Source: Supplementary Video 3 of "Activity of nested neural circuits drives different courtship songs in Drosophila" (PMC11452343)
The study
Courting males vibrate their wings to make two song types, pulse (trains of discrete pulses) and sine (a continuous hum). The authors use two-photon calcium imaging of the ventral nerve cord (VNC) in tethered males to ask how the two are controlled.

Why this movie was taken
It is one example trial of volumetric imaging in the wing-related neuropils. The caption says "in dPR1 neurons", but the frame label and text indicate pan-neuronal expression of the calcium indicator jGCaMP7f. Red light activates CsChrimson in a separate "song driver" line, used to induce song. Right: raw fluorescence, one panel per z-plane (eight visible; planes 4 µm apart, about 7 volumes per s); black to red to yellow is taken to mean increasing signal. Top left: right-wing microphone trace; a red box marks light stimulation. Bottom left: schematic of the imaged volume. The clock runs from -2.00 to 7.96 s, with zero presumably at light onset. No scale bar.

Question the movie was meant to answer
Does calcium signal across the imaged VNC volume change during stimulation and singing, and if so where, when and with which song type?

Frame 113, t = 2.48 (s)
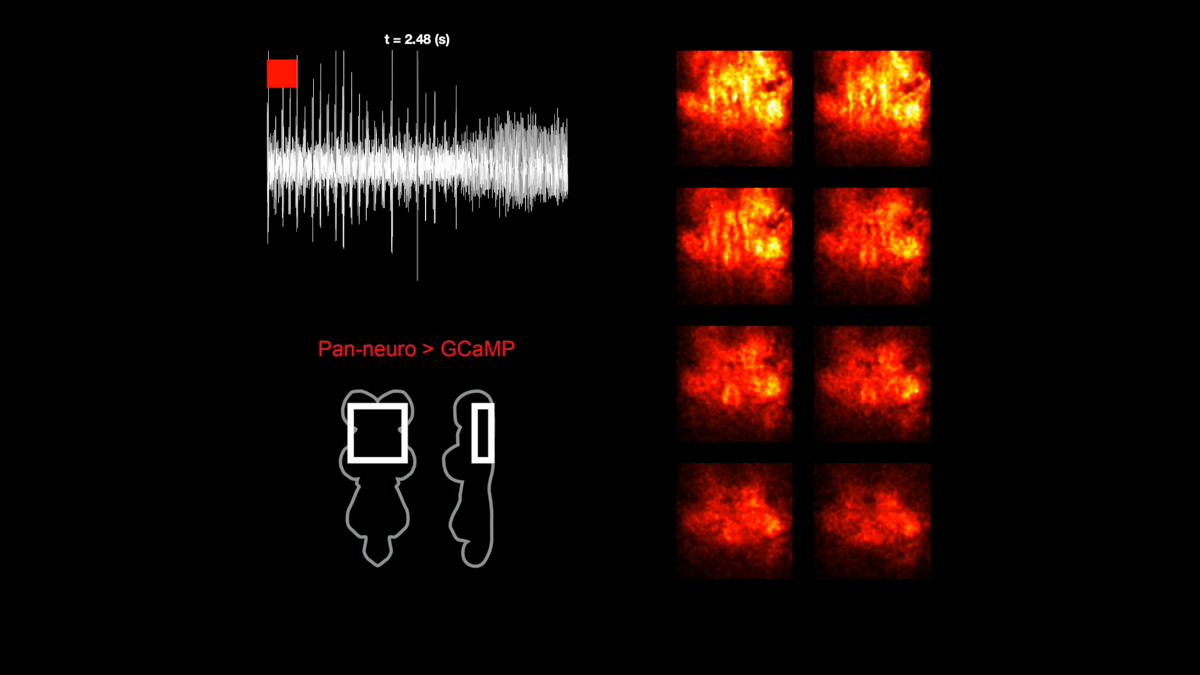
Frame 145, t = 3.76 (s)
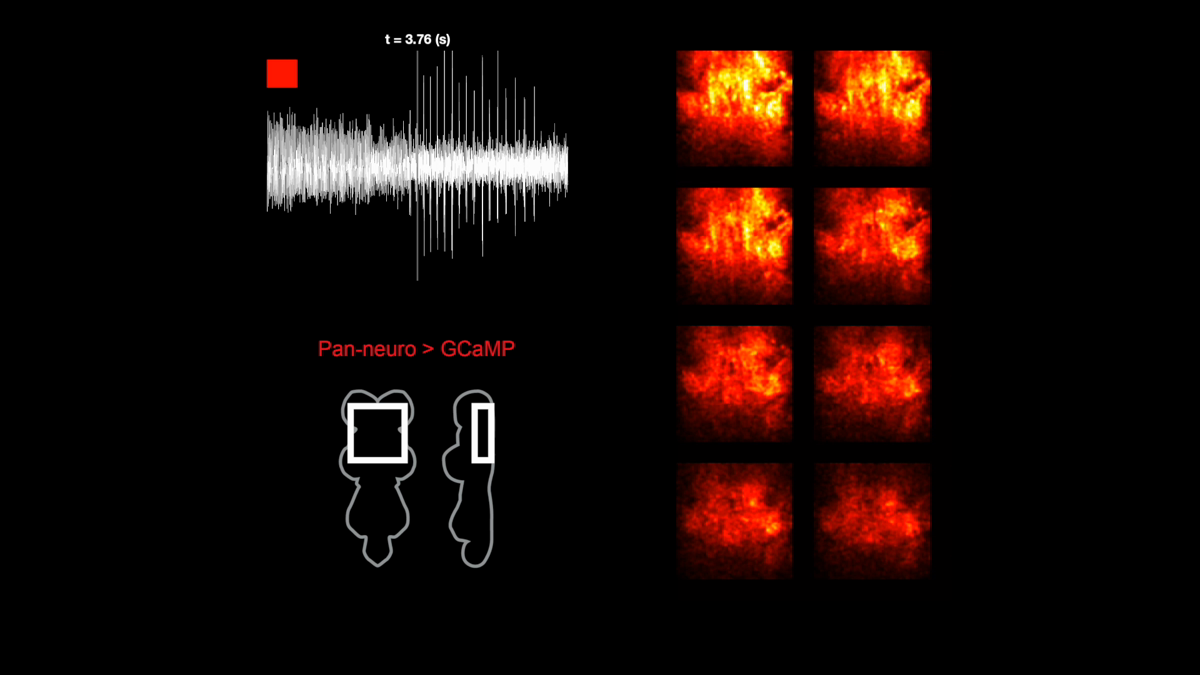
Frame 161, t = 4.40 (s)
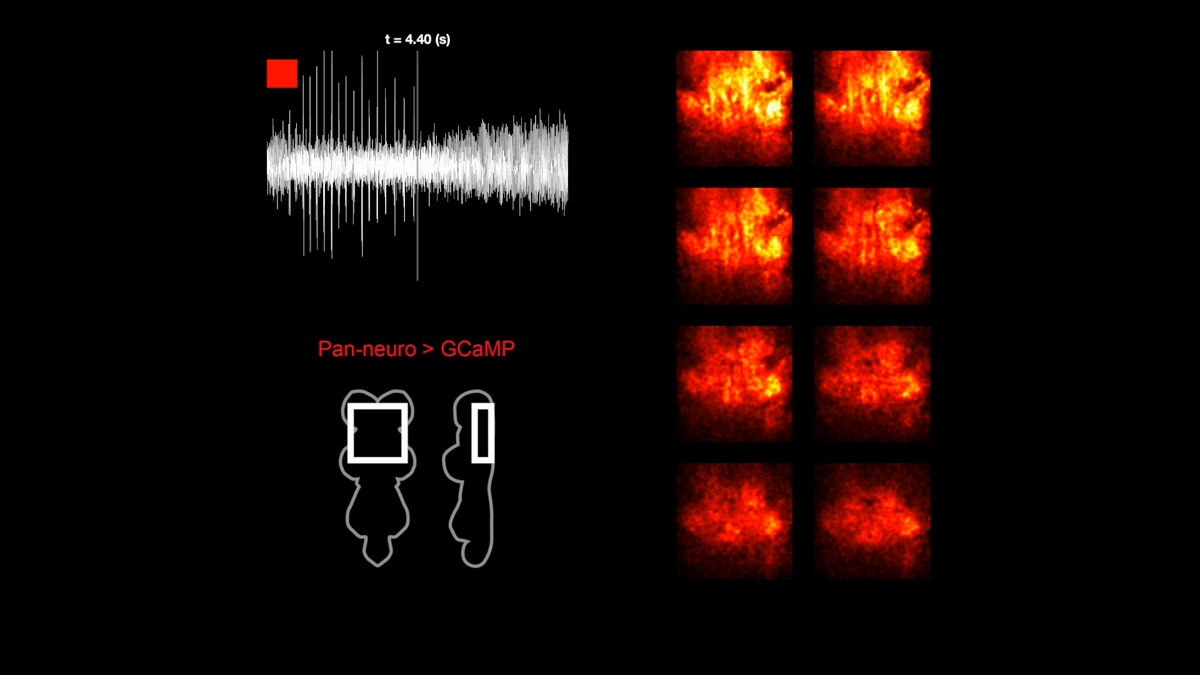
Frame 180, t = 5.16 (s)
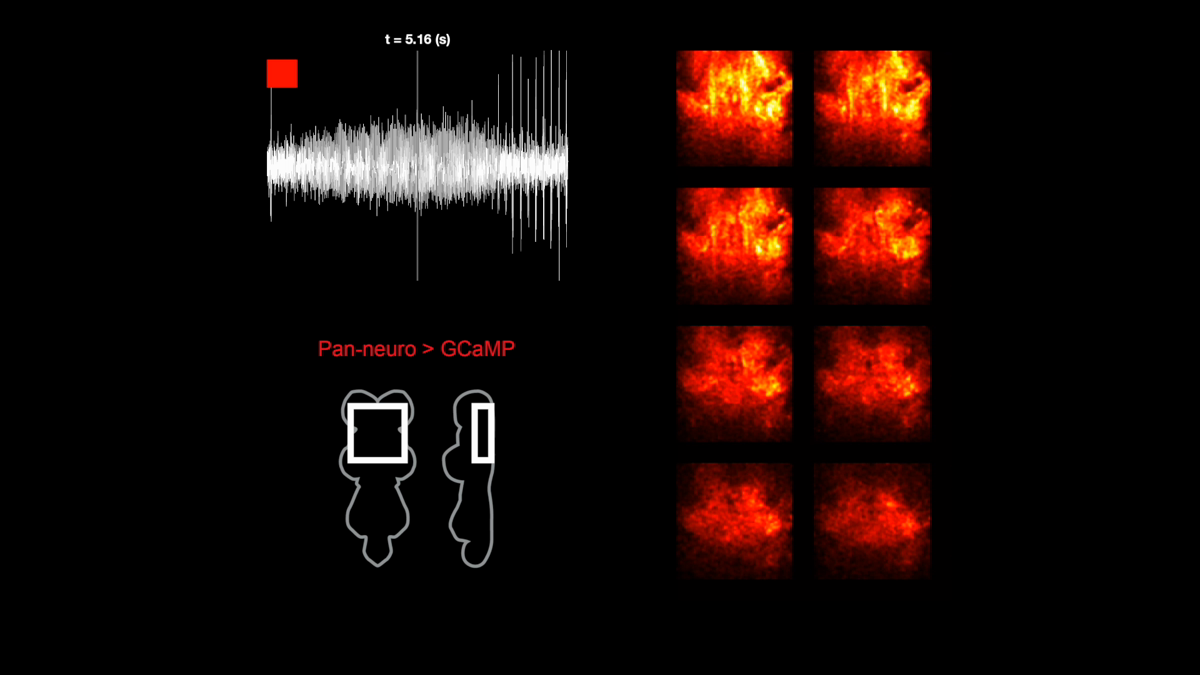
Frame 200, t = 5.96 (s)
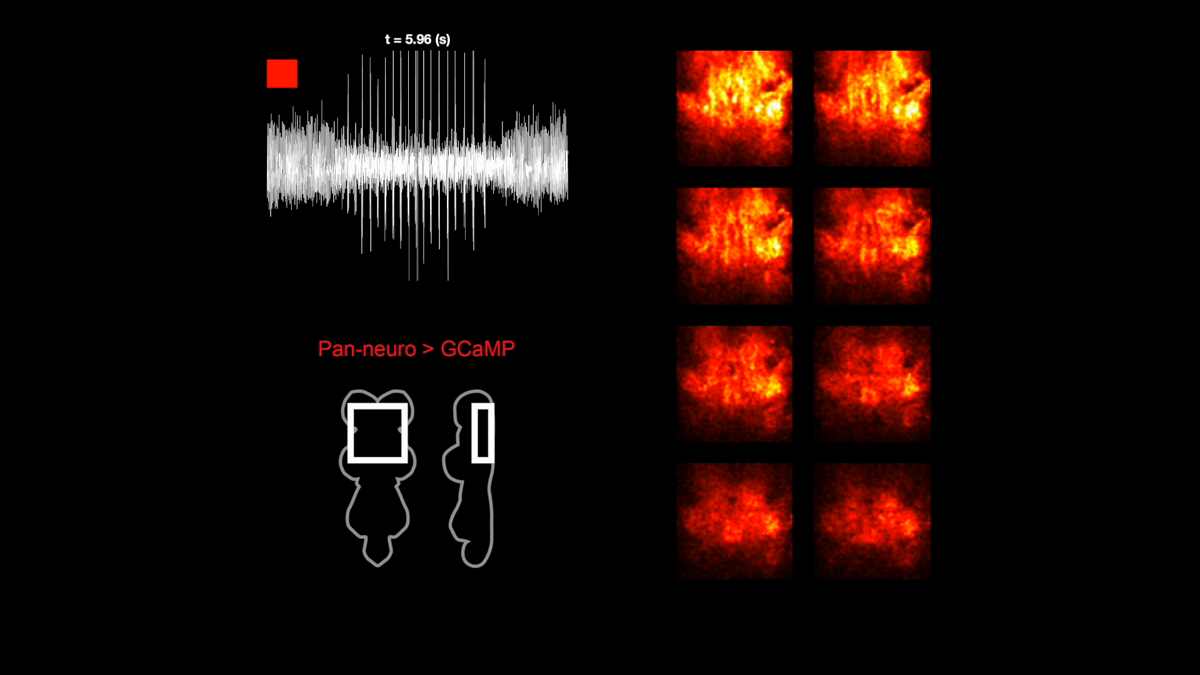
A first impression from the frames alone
Posterior midline neuropil follows song type, but only by degree: high in pulse, lower but well above rest in sine. Seen: under unbroken light the streaks dim in all three sine bouts (notes: about 120-125% above baseline in pulse, 70-80% in sine, deeper planes) and recover with each return to pulse. Most of the volume stays nearly flat and the cord barely moves, so bleaching, focus drift or loss of stimulus fits poorly. The sine plateau lasts through a bout of about 1.4 s, too long for leftover indicator signal. Inference: either the same neurites work at two levels, or pulse-only and shared neurites are mixed in this neuropil. The first would mean song type is set partly by the level of activity in a shared population, not by swapping populations.

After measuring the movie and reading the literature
Midline song-centre signal higher in pulse than sine
In one singing male fly, a paired midline patch of the nerve cord glows about twice its resting level during pulse song and about 1.6 to 1.7 times rest during sine; the source paper already shows this, apparently from the same trial, and reads it as pulse-only neurons added to shared ones.

When this male switches from pulse to sine song, a paired midline patch in the wing region of his nerve cord dims, then recovers with the next pulse bout. The first reader saw this correctly. It holds at 5 of 5 switches in all eight panels, but in one trial of one fly. With repeated frames removed and the song rebuilt from the microphone trace, the patch stands 92-112% above rest in pulse and 56-78% in sine in the four deepest panels; on the streaks, 124-141% and 73-98%. Percentages depend on colour decoding. Elsewhere the median sine-to-pulse ratio is 0.95, against 0.61 here, though a lateral patch dims too.

Motion was the missing control. A small apparent depth shift does follow the song (0.26-0.81 um), but gain and motion together predict only 0.035-0.084 of a 0.15-0.42 change, and a clear drop remains in 18 of 18 panel-pairs.

What causes the sine level is not shown by this movie. The reader offered two readings: one set of neurites at two levels, or pulse-only and shared neurites mixed. The voxels cannot separate them, and the film ends before the light goes off. Several measurements speak against a simple account. The midline exceeds neighbouring tissue in all three sine bouts, so general background does not explain it all. Its sine pattern resembles the pulse-selective pattern (r = 0.72), as either reading allows. It was already well above rest before the first clear pulse, so part may be driven by the light. And the reader's case against leftover indicator signal is weaker than stated: dPR1 has a half-decay near 1 s, and forcing that rate cuts the fitted floor to 0.17-0.28, although the fit worsens.

The finding is already in the paper. Fig. 4c shows what appears to be this trial, with the same streaks boxed, bright in pulse and dimmer but present in sine. Nine dorsal recordings show it. The authors say voxels combine neurons and infer one population active in both songs and another only in pulse. Removing the indicator from fru neurons strongly reduces the preference, and stimulating dPR1 but not TN1A-2 lights this strip. I therefore favour the mixture at about 75%, largely on the paper's evidence. Whether any single midline type holds a lower steady level in sine is open; I give it 12%. Only a single-trial number for the plateau is new, so interest is low.

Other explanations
1. One population at two levels: about 12%. For: r = 0.72, persistent streaks, midline above its surround in sine; the example pMP2 trace also does not return to rest between pulse bouts. Against: dPR1 is reported inactive in sine. The movie cannot separate this from a mixture.

2. Indicator carry-over as the whole sine level: about 6%. For: the paper's 1 s half-decay; with tau fixed at 1.46 s the floor falls to 0.17-0.28; the dPR1 signal is still 42-44% of maximum at the end of sine bouts though reported inactive. Against: decay to zero fits worse in 3 of 3 bouts (rms 0.034, 0.028, 0.056 against 0.023, 0.017, 0.028), and forcing slow decay worsens the fit in 3 of 3. Late in the longest bout the signal averages 0.58 with a slope of -0.04 per s.

3. Motion with wing posture as the main cause: about 3%. For: a song-locked apparent axial shift of 0.26-0.81 um and an in-plane y difference up to 0.39 px. Against: predicted effect is far too small in all six panels tested; non-fru recordings largely lack the effect.

4. Light-evoked activity unrelated to song: likely contributes to the level above rest (pre-song rise) but cannot cause switching under steady light.

5. Bleaching, loss of light, repeated frames or clipping: against, recovery in 2 of 2 full later pulse bouts, light on throughout, no main-movie voxel above the chosen top-range limit. MOESM5 has 1.2% of pixels above it.

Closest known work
Nearest: PMC11452343 (source, opened): same data, region, direction and mixed-population reading. Left as new: only a number for the midline sine plateau from one trial.
PMC10600009 (opened, keyword passages): TN1 cell-body calcium during pIP10 stimulation and a model of mutually inhibiting pulse and sine nodes; no midline neuropil result in the passages read.
PMC12559195 (opened, keyword passages): shared brain neurons for song and vibration; not this neuropil. It cites Lillvis et al. 2024 on nested song circuits, which I did not find in the open search and did not read.

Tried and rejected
First song time scale (about 70 px/s) was wrong because periodic pulses aliased the shift; corrected to 187.5. Sine level as general background only: rejected after comparison with neighbouring tissue. Decay to zero: worse in 3 of 3 bouts. Forced slow decay: lower floor, worse fit; deconvolution with slow tau makes early sine lower than late sine. The claim that 1.4 s is too long for leftover signal was not accepted as stated. Axial motion: run on request, real but too small. Pixel checks preceded any reading of the paper; a check was issued together with the first look at it, and later tests were done with it in view.

